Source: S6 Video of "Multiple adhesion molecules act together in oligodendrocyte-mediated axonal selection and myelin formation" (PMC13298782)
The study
The authors use living zebrafish larvae to ask what three adhesion molecules linked to myelin (Cadm4, Cntn1b and Mag) do in oligodendrocytes, the cells that make myelin in the central nervous system. They compare wild-type fish with double and triple knockouts.

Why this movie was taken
It is the wild-type example in a set of time-lapse recordings of single oligodendrocytes, one per genotype. Larvae were anaesthetised, mounted on their side in agarose and imaged in the spinal cord by confocal microscopy at 2.5-3.5 days post fertilization. Cells were sparsely labelled by injecting a myrf:EGFP-CAAX plasmid, which puts membrane-targeted EGFP in newly differentiated and early myelinating oligodendrocytes; cells were chosen at the pre-myelinating stage. There is one panel, in greyscale, where brighter means more EGFP. Frames are probably maximum projections of z-stacks (0.5 µm steps), as in the matching figure. One frame every 15 min for 13 h; a clock is printed in the frames. Scale bar 10 µm.

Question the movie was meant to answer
What happens to a single labelled wild-type oligodendrocyte and its processes over 13 h?

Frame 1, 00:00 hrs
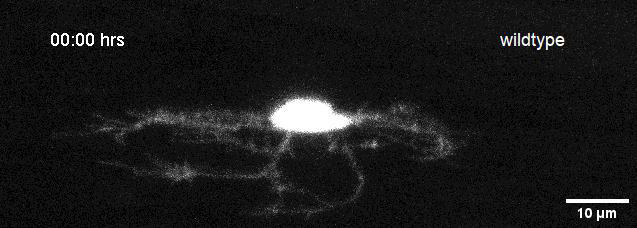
An oligodendrocyte at the pre-myelinating stage is sampling axons in the larval spinal cord before committing its membrane to sheaths. The cell sends out fine processes that, in other live-imaging work, extend, retract and touch many axons; some contacts are stabilised and become sheaths that wrap the axon and lengthen along it, while others are withdrawn. Adhesion molecules at the axon-glia interface, including Cadm4, Cntn1b and Mag, are candidates for helping decide which contacts last and where membrane goes. This wild-type cell gives the baseline for the knockouts.

The myrf promoter being active indicates that the cell has begun differentiating, and EGFP-CAAX outlines its membrane. The soma, about 13 µm long, is saturated, while the processes are dim, as expected for thin membrane. The arbor is already elongated: processes run nearly 30 µm one way along the long axis and somewhat less the other, probably following longitudinal axons, which are unlabelled. Other branches leave one flank of the soma, cross about 10 µm of tissue, then turn parallel to that axis, one by a wide curve. Small bright swellings may be membrane accumulations or overlapping branches. I see no clear paired-edge, uniform tubes that would identify established sheaths, so the cell is probably still exploring, although some aligned stretches could be early ensheathments.

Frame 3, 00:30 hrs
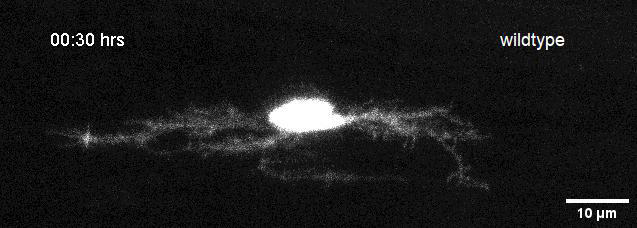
The oligodendrocyte is remodelling its arbor within minutes, dropping some branches while extending others, as expected of a cell still sampling axons. On its flank, the long process with the swelling shortens from almost 30 µm to about 16 µm in the first 15 min and is gone by 30 min, so that aligned stretch was not a stable sheath. The wide-curving branch also shortens, then disappears. Meanwhile the flank stalk's offshoot in the opposite direction, faint at 15 min, now runs over 20 µm parallel to the long axis. At the far end of the arbor on that side, fine twigs appear by 15 min, and one persists, reaching about 8 µm sideways.

Rapid actin and microtubule turnover probably drives this, with weakly adhering contacts being released. Whether recovered membrane feeds the new branches cannot be told. The main axial bundles endure, though their strands rearrange, and none yet looks like a sheath.

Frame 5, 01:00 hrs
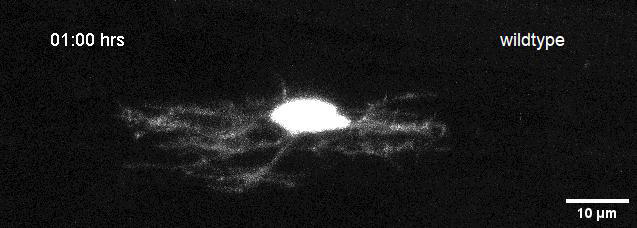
The oligodendrocyte is pulling in its farthest tips while building more branches nearer the soma, so its sampling shifts rather than simply spreading. On the longer side of the arbor, reach falls from about 35 to 24 µm in two similar steps; on the other it holds until 00:45, then drops from about 22 to 16 µm. The sideways twig there elongates and turns back parallel to the axis by 00:45, yet is gone by 01:00. Alignment alone evidently does not secure a contact. A fine process from the opposite flank of the soma also appears and then shortens within this half hour.

The flank offshoot that seemed to be establishing itself is lost by 00:45. Branches there now run mainly the other way, and by 01:00 a brighter stalk carries a fan of them, one thin strand reaching over 20 µm. The stalk probably endures as a trunk, gaining membrane while its terminal branches turn over, though overlapping strands could also brighten it. No sheath is distinguishable yet.

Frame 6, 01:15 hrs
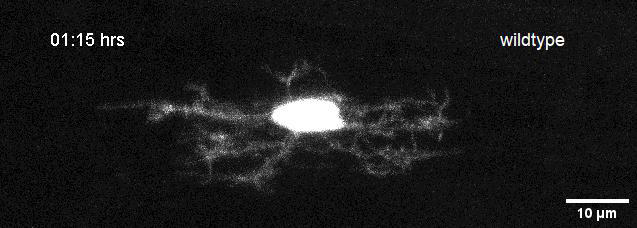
The oligodendrocyte is now probing sideways, across the axon tracts, as well as along them. The short process on the flank opposite the stalk, which had been shrinking, regrows into a forked twig about 5-6 µm tall. Small cross-axis twigs also appear near both ends of the arbor. On the shorter side, the compact axial bundle opens into a loose mesh, and a strand beside it bows outward into a loop, so that bundle was probably several thin processes rather than a sheath.

The cell also partly reverses its retreat: on the longer side one fine tip extends to about 28 µm, past a bright knot, while neighbouring strands pull back. The knot could be a branch point or gathered membrane. The flank stalk persists, but its longest strand loses roughly 8 µm, supporting the idea of a lasting trunk with fast-changing, probably actin-driven, terminal branches. None of these contacts yet looks committed.

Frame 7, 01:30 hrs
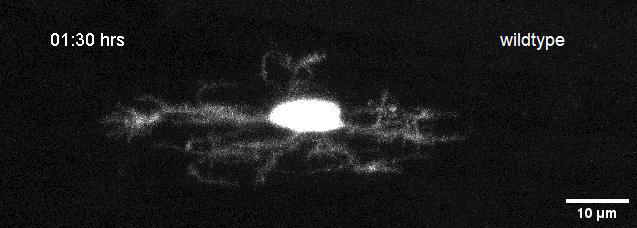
The oligodendrocyte keeps sampling, but it is now also moving more membrane outward along one axial path. On the longer side, the bright knot lies 4-5 µm farther from the soma than at 01:15, and a thicker bundle fills the stretch behind it. The fine tip that had gone ahead is no longer distinct, so a thin process probably scouted a path that bulkier membrane then followed; a new branch cluster could look the same.

The cross-axis twig on that bundle is replaced by a hooked one that turns back parallel to the axis, and the forked twig on the opposite flank lengthens to about 7 µm as its arms curl and thicken. On the shorter side, reach holds near 19 µm while the far cross-axis twig goes and others appear nearer the soma.

The flank stalk has dimmed and thinned, which weakens my earlier reading of it as a lasting trunk. No sheath is evident.

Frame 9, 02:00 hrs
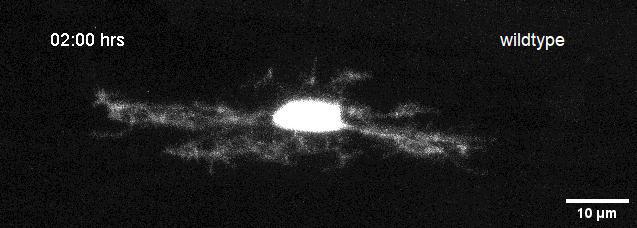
The oligodendrocyte is concentrating its membrane along the axon tracts while trimming branches that run across them. On the shorter side, a fine leading process takes reach from about 19 to 25 µm by 01:45. By 02:00 reach has barely changed, but the bundle behind it is broader and splits into two strands out to about 20 µm. This fits the idea that thin processes scout a path and bulkier membrane follows, though gathered neighbouring processes would look similar.

The longer side reaches about 31 µm, then withdraws slightly to a blunt, upturned end. Its bright knot has dispersed into an evenly filled bundle, so it was a transient accumulation or overlap rather than an anchored site.

On the stalk's flank, the hooked and swollen branches are lost, leaving a compact, axially aligned mesh. The opposite flank's forked twig gives way to a spike, then several short twigs. Contacts are probably being selected, but no clear sheath is visible.

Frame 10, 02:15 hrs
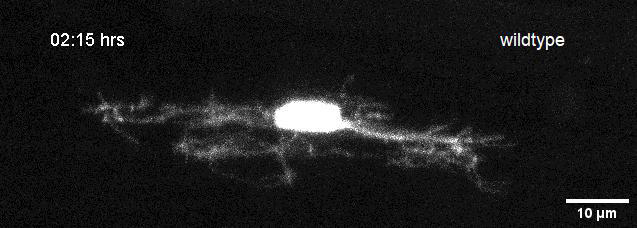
The oligodendrocyte is consolidating one main process on its shorter side while sending fresh exploratory branches from that process's far end. The two-stranded bundle there has become a brighter, straighter strand running about 19 µm from the soma to a bright branch point, with a fainter mesh alongside. From this hub, fine tips reach almost 28 µm along the axis, and another hooks away sideways before turning parallel to it. Membrane has probably gathered into a supporting trunk, likely with microtubules inside, while actin-driven tips explore; strands drawn together could look the same. The neighbouring upper branch has shortened by about 8 µm.

On the longer side, the blunt end gives way to a spray of twigs, one angling back toward the soma. The stalk's compact mesh opens, and a branch drops about 8 µm from the soma with a fine arc trailing from its end, so the trimming of cross-axis branches at 02:00 was temporary. The opposite flank has lost most of its twigs. No sheath is recognisable yet.

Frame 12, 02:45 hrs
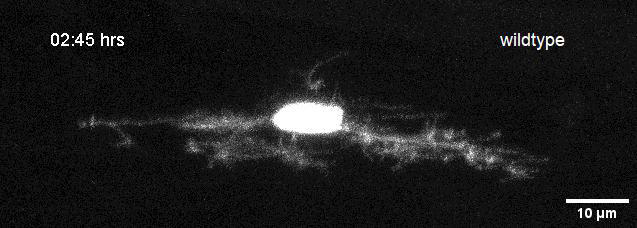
The oligodendrocyte is pushing membrane farther along the axon tracts on its shorter side while pruning the other end to one thin process. On the shorter side, the trunk forks by 02:30, one arm axial and one slanting sideways. By 02:45 lumpy, branched membrane reaches roughly where the slanting arm had led and its fine tips extend to about 32 µm, while the axial arm has mostly gone. This again fits bulk membrane following a scouting process. The trunk itself is now dimmer and rougher, so its membrane probably spread outward; I made it sound too settled at 02:15.

On the longer side, the spray sends a tip to about 35 µm, then collapses to a single strand of about 31 µm with one short hooked side twig. The stalk's dropping branch shortens and disappears. Across the soma, a curled process reaches about 8 µm within 15 min, its link to the cell too faint to see, and fine axial strands reappear nearby. No sheath is evident.

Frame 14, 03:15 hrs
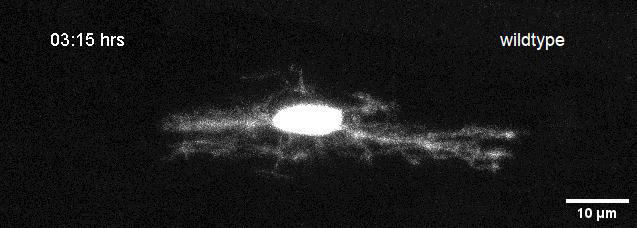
The oligodendrocyte is abandoning its farthest contacts on one side and gathering membrane into a branched trunk on the other, so the arbor's bias has reversed. On what was the longer side, the thin scout retracts from about 31 to 27 µm by 03:00, then to 18 µm, leaving a blunt, diffuse bundle; this time bulk membrane did not follow the scout. A strand of the neighbouring mesh also reaches out beneath it at 03:00 and withdraws.

On the other side, reach slips only from about 33 to 29 µm. The lumpy membrane there spreads into a mesh, then resolves into a clearer trunk that divides into roughly axial prongs with bright tips. Some contacts may be better anchored here, perhaps by adhesion, although strands bundling together could look the same.

The curled process becomes a T-shaped branch with a visible stalk, confirming that it belongs to this cell. Nearby, an axial branch swells, then shortens by nearly half. No sheath is evident.

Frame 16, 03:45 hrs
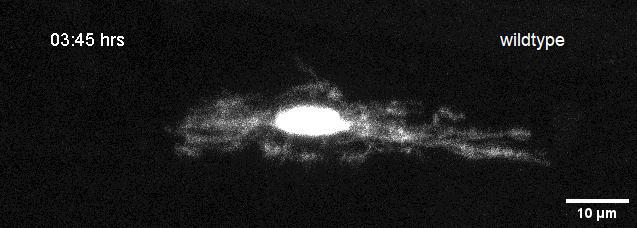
The oligodendrocyte is reinforcing the two axial prongs on its longer side while replacing most side branches near the soma. By 03:30 two fine tips run ahead of the prongs to about 35 µm. By 03:45 one is gone, but the prong behind the other is brighter and straighter, tapering to a tip at about 33 µm. Membrane has probably filled in behind a retained scout, again without excluding neighbouring strands drawn together. Both prongs have now lasted 30 min, making them the best candidates for stabilised contacts, but neither has the even outline of a sheath.

The trunk feeding them becomes patchier and more diffuse near the soma, so stable distal prongs do not require a compact base. On the shorter side, reach stays near 17 µm while the blunt bundle spreads into a mesh of strands. The T-shaped branch is gone by 03:30, replaced by short spikes and then an arched strand. Across the soma, an oblique process about 11 µm long appears and disappears within 30 min.

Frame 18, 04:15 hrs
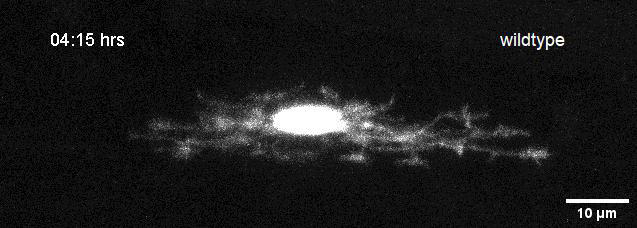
The oligodendrocyte is re-exploring its shorter side while keeping both paths on the longer side, though their membrane is less settled than I suggested. On the shorter side, a fine tip advances from about 17 to 20 and then 23 µm. The mesh behind it gathers into a dense axial strand by 04:00, then separates into patchy strands, so bundling there lasts only minutes. A small cluster about 14 µm out stays in place throughout, perhaps marking an adhesive contact.

On the longer side, the brighter prong sends a tip to about 35 µm, then withdraws slightly. Its middle thins while a twig-bearing swelling forms at its end. Membrane has probably shifted outward, though strands separating could look the same. Its partner also persists, but neither prong is becoming a uniform sheath.

The hooked side branch beside them gains a clear stalk and cross-axis twigs, so some side branches outlast others. Over the soma, on the flank opposite the stalk, the thin spike rising from the arched strand is gone by 04:00, while a bright part of the arch remains until 04:15.

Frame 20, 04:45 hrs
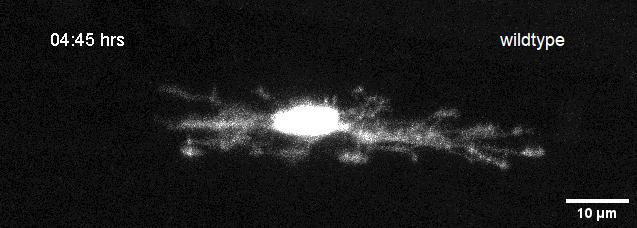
The oligodendrocyte is holding a few contacts in place while membrane around them keeps reorganising. On the shorter side, the cluster about 14 µm from the soma persists, strengthening the case for an anchored contact. The fine axial tip withdraws to about 19 µm by 04:30, and the diffuse mesh behind it then gathers into a brighter strand reaching about 17 µm. A new, slightly oblique branch appears alongside by 04:45.

On the longer side, both prongs remain, with the brighter one's tip near 32 µm, but their membrane still shifts. It spreads behind the terminal swelling at 04:30, then part resolves into a slanting branch with a bright tip. The hooked branch loses its cross-axis twigs, then most of its length, so its earlier stalk was not lasting.

On the stalk's flank, a short axial patch persists and lengthens slightly to about 4 µm, while a neighbouring patch fades. The survivor could be an early ensheathment, but no tube-like outline confirms this.

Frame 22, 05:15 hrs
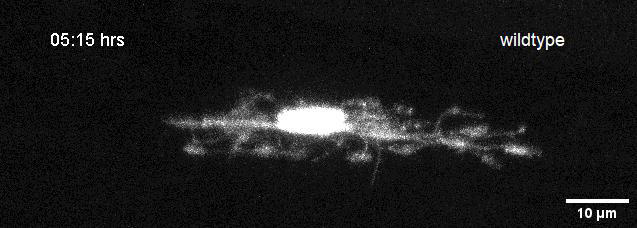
The oligodendrocyte is keeping a set of small contacts beside the axon tracts while its exploratory branches keep turning over. On the stalk's flank, the 4 µm axial patch stays in place, and by 05:15 a fine curved stalk appears to link it to the cell. Two more patches form in line with it by 05:00 and remain. Together with the older cluster on the shorter side, they lie in a row parallel to the axis, probably along one axon or a few neighbours. A stalk feeding an axial patch is how an early sheath might begin, but the patch is not lengthening, so this remains a guess.

Exploration continues: a thin process extends about 6 µm beyond the row by 05:15. On the shorter side, the oblique branch is lost, while the axial strand shortens to about 14 µm and recovers to 18 µm.

On the longer side, reach holds near 31 µm as the trunk sharpens and the slanting branch shortens. The hooked branch regrows into an arch, so its loss at 04:45 was temporary.

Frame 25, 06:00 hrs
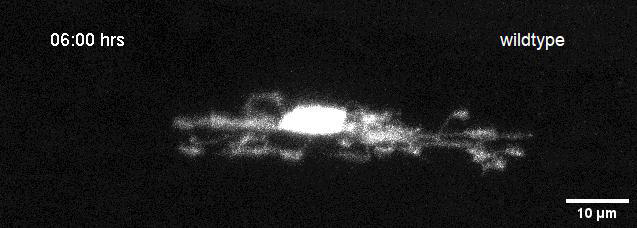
The oligodendrocyte is drawing membrane from fine exploratory tips and shared trunks into small axial swellings on thin stalks, which is how sheath-bearing branches might begin. On the longer side, reach stays near 29-31 µm, but the single thick trunk thins. By 06:00 it resolves into two fine strands leading to bright distal patches. The lower one bends sideways by 05:45 and carries a cluster about 6 µm off the soma's axis, while the former terminal swelling shrinks. The arch loses its long tip, then ends as a thin stalk with an axial patch about 3 µm long.

The thin process beyond the row is gone by 05:30. Within the row, the oldest cluster holds and a patch beside the soma persists from 05:30, but neighbours merge, separate and dim, so I overstated how fixed the row was. On the opposite flank, an arched process near the soma endures. The shorter side's tapered tip becomes blunt, at about 17 µm. No patch is clearly lengthening, so sheath formation remains unproven. It is not ruled out: in other zebrafish oligodendrocytes, membrane lengths of only about 2 µm already wrap axons, and most of these are soon lost (PMC10198724).

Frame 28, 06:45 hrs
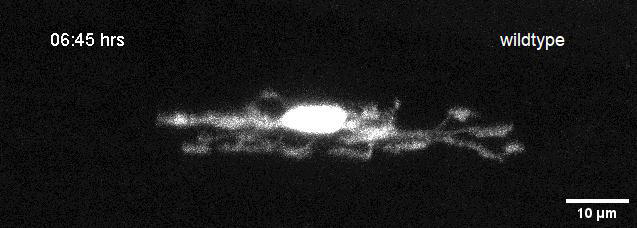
The oligodendrocyte is tidying its twig-bearing clusters into smoother axial segments on thin branches, the strongest hint so far of early ensheathment. On the longer side, the lower strand's cluster loses its twigs by 06:30, leaving a clean slanting process that ends in a small axial patch. The upper strand drops its fine tip by 06:15, then carries a fairly even segment about 5 µm long. The stalked patch stays on its branch, thickening and lengthening slightly to about 3.5 µm. Membrane is probably spreading along held axons while actin-rich twigs are withdrawn, but short segments may still be lost.

The row on the stalk's flank also looks more linear, with several segments of roughly 4-9 µm; it seems nearly continuous on the shorter side at 06:30 before gaps return, so neighbours may overlap. The shorter side's main tip advances from about 17 to 20 µm. Exploration continues: the opposite flank's arch opens, and a new cross-axis spike appears at 06:45.

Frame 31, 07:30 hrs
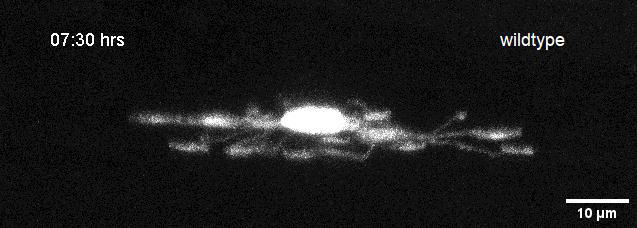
The oligodendrocyte is now extending several smooth axial segments along held paths, which is stronger evidence that it is moving from sampling to ensheathment. At the far end of the row on the stalk's flank, a segment grows through each 15 min step, from about 4.5 to 6.5 µm; its soma-side edge stays put while its outer edge advances. A neighbour condenses from diffuse membrane, leaving a clear gap between them. On the longer side, the upper segment lengthens to about 8 µm and the lower patch from about 3 to 5 µm, both beyond thin branches. Close to the soma on the opposite flank, a tangle of twigs sharpens into a separate axial segment about 4.5 µm long. Membrane is probably being delivered to adhering contacts and spreading along axons, although wrapping itself is not resolved.

Selection continues: the stalked patch shrinks to a small tip, so it was not as secure as its thickening suggested. The cross-axis spike is gone by 07:15 and the opposite arch is largely withdrawn by 07:30, while the shorter side's main process advances from about 20 to 25 µm.

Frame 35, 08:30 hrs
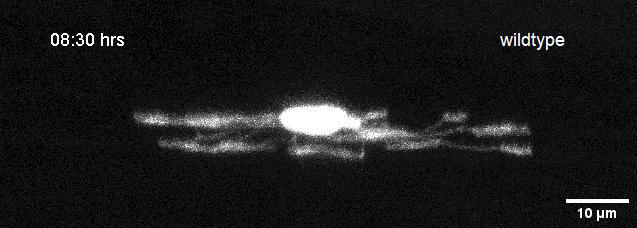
The oligodendrocyte is shifting further from sampling to ensheathment, spreading membrane along held axons and withdrawing most remaining side twigs. On the stalk's flank, the segment beneath the soma sharpens into an even strip about 12 µm long, with fine links toward the cell. The clear gap between the row's two outer segments closes by 08:00 as both lengthen toward each other, making a band of about 19 µm by 08:30. They could be neighbouring sheaths meeting, or overlapping on adjacent axons.

On the longer side, a segment near the trunk roughly doubles to about 8.5 µm and the upper distal one reaches 9 µm. The lower distal patch sends out a tip at 08:00, then loses it, with little net growth. The stalked patch regrows to about 4 µm, so its shrinkage at 07:30 was not a loss.

The shorter side's main process stays near 23-24 µm while a transient gap divides it, suggesting separate segments. Adhesion and membrane delivery probably drive this smoothing, though wrapping remains unresolved.

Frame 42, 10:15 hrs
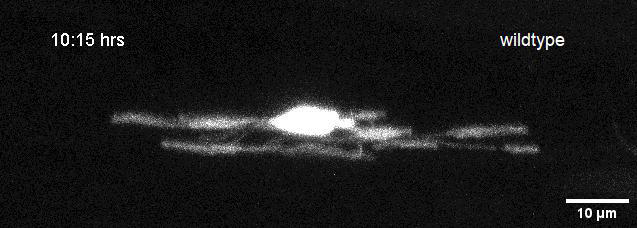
The oligodendrocyte is committing to fewer contacts, lengthening several sheath-like segments while eliminating a weaker one. On the longer side, the stalked patch thins to a spike by 09:00 and is gone by 09:30, so its regrowth at 08:30 did not mean it was secured. It was probably a lost nascent sheath: in another wild-type cell of this study, a similar short patch on a thin stalk, labelled as a retracting sheath, also shrinks to its stalk and goes. The upper distal segment, meanwhile, grows from about 9 to 13 µm, mainly toward the soma. On the shorter side, the outermost segment lengthens from about 5 to 10 µm; the gap behind it stays visible until 10:00 and then almost closes, supporting separate neighbouring segments.

On the stalk's flank, the strip beneath the soma dims as it spreads to meet the row, leaving an almost continuous band about 32 µm long, probably of several segments. A fine stalk joins the strip, whose end extends past it by 10:15, as expected when membrane spreads both ways from a delivery point. The lower distal patch barely grows, and its brief tip at 09:30 withdraws. From 09:45 a dim, diffuse body enters beyond the longer side, probably a neighbouring cell. Early ensheathment now looks likely, though wrapping remains unresolved.

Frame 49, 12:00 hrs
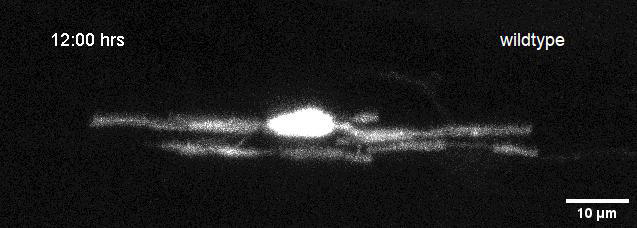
The oligodendrocyte is maintaining most of its chosen contacts and enlarging them as sheath-like segments. On the longer side, the inner segment of the upper path extends about 4 µm outward and meets the distal segment by 11:30, making a band of about 28 µm. The lower distal patch dips to about 4 µm at 10:45, then grows to 7 µm, so its earlier stall was not permanent. On the shorter side, reach rises from about 26 to 28 µm, mostly after 11:30. Growth is not uniform: the short segment beside the soma on the opposite flank shrinks from about 5 to 3.5 µm.

On the stalk's flank, a gap opens beneath the soma by 11:00, is widest at 11:30, then narrows. The long band therefore includes at least two segments, each roughly 15 µm, and a fine oblique stalk feeds one. Membrane probably spreads along adhering axons, with edges still adjusting where neighbours meet.

A dim neighbouring cell moves in. Its diffuse body waits beyond the longer side until 11:00, then travels about 25 µm along the axis by 11:30 and stops beneath the distal segments. The faint threads beyond the lower patch and obliquely across the upper flank arrive with it, so they are probably its processes, perhaps those of a migrating oligodendrocyte-lineage cell. Wrapping remains unresolved.

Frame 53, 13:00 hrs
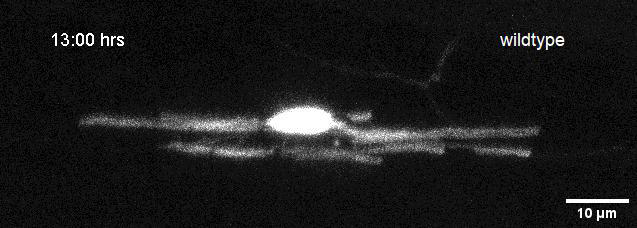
The oligodendrocyte is now mostly growing its sheath-like segments at their edges, and its own exploration has nearly stopped. On the shorter side, the outer tip advances steadily from about 28 to 30 µm, and the upper band on the longer side gains about 1.5 µm. The lower distal patch lengthens from 7 to 9 µm by spreading toward the soma while its outer end withdraws slightly, so its two edges behave differently. On the stalk's flank, the shorter-side segment likewise advances toward the soma as its far end recedes, leaving a narrow gap. The ladder of twigs joining the bands near the soma clears by 12:30, and the strip beside it extends almost 2 µm. The short segment beside the soma on the opposite flank stays at only 3-4 µm.

The faint upper thread branches and lengthens in two directions, so the dim neighbour is still exploring. Its diffuse body shifts about 10 µm toward this cell's soma by 12:30, then becomes hard to separate from the brighter cell's glow. Over 13 h, this wild-type cell has replaced a shifting arbor with a few axial, mostly lengthening segments. Early ensheathment is the likely explanation, though wrapping is never resolved, and the adhesion molecules' role needs the knockouts.

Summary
A differentiating oligodendrocyte samples axons with short-lived processes, keeps some contacts and spreads membrane along them as sheaths. EGFP-CAAX shows this cell's membrane; the axons are unlabelled. From 00:00 to about 05:30, processes extended and retracted within 15-30 min. Even long, axially aligned branches were lost, and the longer side of the arbor switched around 03:00. Thicker membrane sometimes followed a fine scout, but not always. From about 04:15, small patches held their place beside the tracts. Between 06:00 and 07:30, twig-bearing clusters became smoother segments on thin branches and began lengthening. From 07:30 to 10:15, these segments grew, neighbours met and a stalked patch was eliminated by 09:30. By 13:00, a few smooth axial bands remained, reaching about 30-34 µm from the soma on each side, with growth mostly at segment edges, while one short segment beside the soma had shrunk. From 09:45 a dim neighbouring cell moved in along the axis, bringing the faint threads seen late in the movie. Adhesion, cytoskeletal turnover and membrane delivery probably drive the main cell's changes, but none was measured.

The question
The movie answers the question clearly for process behaviour and partly for myelination. This wild-type oligodendrocyte replaces a branched, shifting arbor with fewer, smoother, axially aligned segments, most of which lengthen. Frames from 00:00 to 04:15 show exploration, 06:00 to 07:30 the transition, and 08:30 to 13:00 lengthening and consolidation. Selection continues into the late phase, since one patch shrank, regrew and then disappeared by 09:30. The segments are probably early sheaths, but wrapping is not resolved, axons are invisible and overlapping segments cannot be counted reliably. Attempts are also undercounted: in other zebrafish oligodendrocytes, ensheathments of about 2 µm form and vanish repeatedly, 80-90% are lost, and 5 min frames were needed to follow them (PMC10198724). Some early patches here may therefore already have been brief sheaths. A second wild-type cell in this study passes through the same sequence on a similar schedule and also loses a stalked patch, but keeps more segments, so two cells show the pattern and not its variation. Without the knockouts this movie says nothing about what Cadm4, Cntn1b or Mag do.

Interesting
1. The retained contacts lie close to the soma. Early branches reached about 13 µm beyond its edge on one flank, but final segments there lie within about 5 µm, while the arbor's axial span grew from about 60-70 to 75 µm. Nearby axons may be more permissive, or distant branches harder to supply. I am confident of the narrowing, not the cause. Axon labelling and 3D tracing would test this.

2. Segment edges can move differently: the lower distal patch grew toward the soma after 12:00 while its outer end withdrew. Each edge may be regulated locally, or the whole segment may slide while growing. The dim neighbour's thread had reached that outer end by 10:45, so an outside influence is also possible. I am moderately confident of the edge movements. Photoconverting a spot of membrane, with an axonal landmark and both cells labelled, would separate these.

3. Segments formed in rows whose gaps opened and closed. Sister sheaths may meet on one axon and limit each other's growth, or overlap on neighbouring axons. In mouse optic nerve, 55 reconstructed oligodendrocytes never myelinated one axon twice (reviewed in PMC5102443), which favours neighbouring axons, although more than one immature sheath on an axon has been allowed for in zebrafish (PMC10198724). I am unsure. Axon labelling would tell which, and ablating one segment would test whether its neighbour then extends.

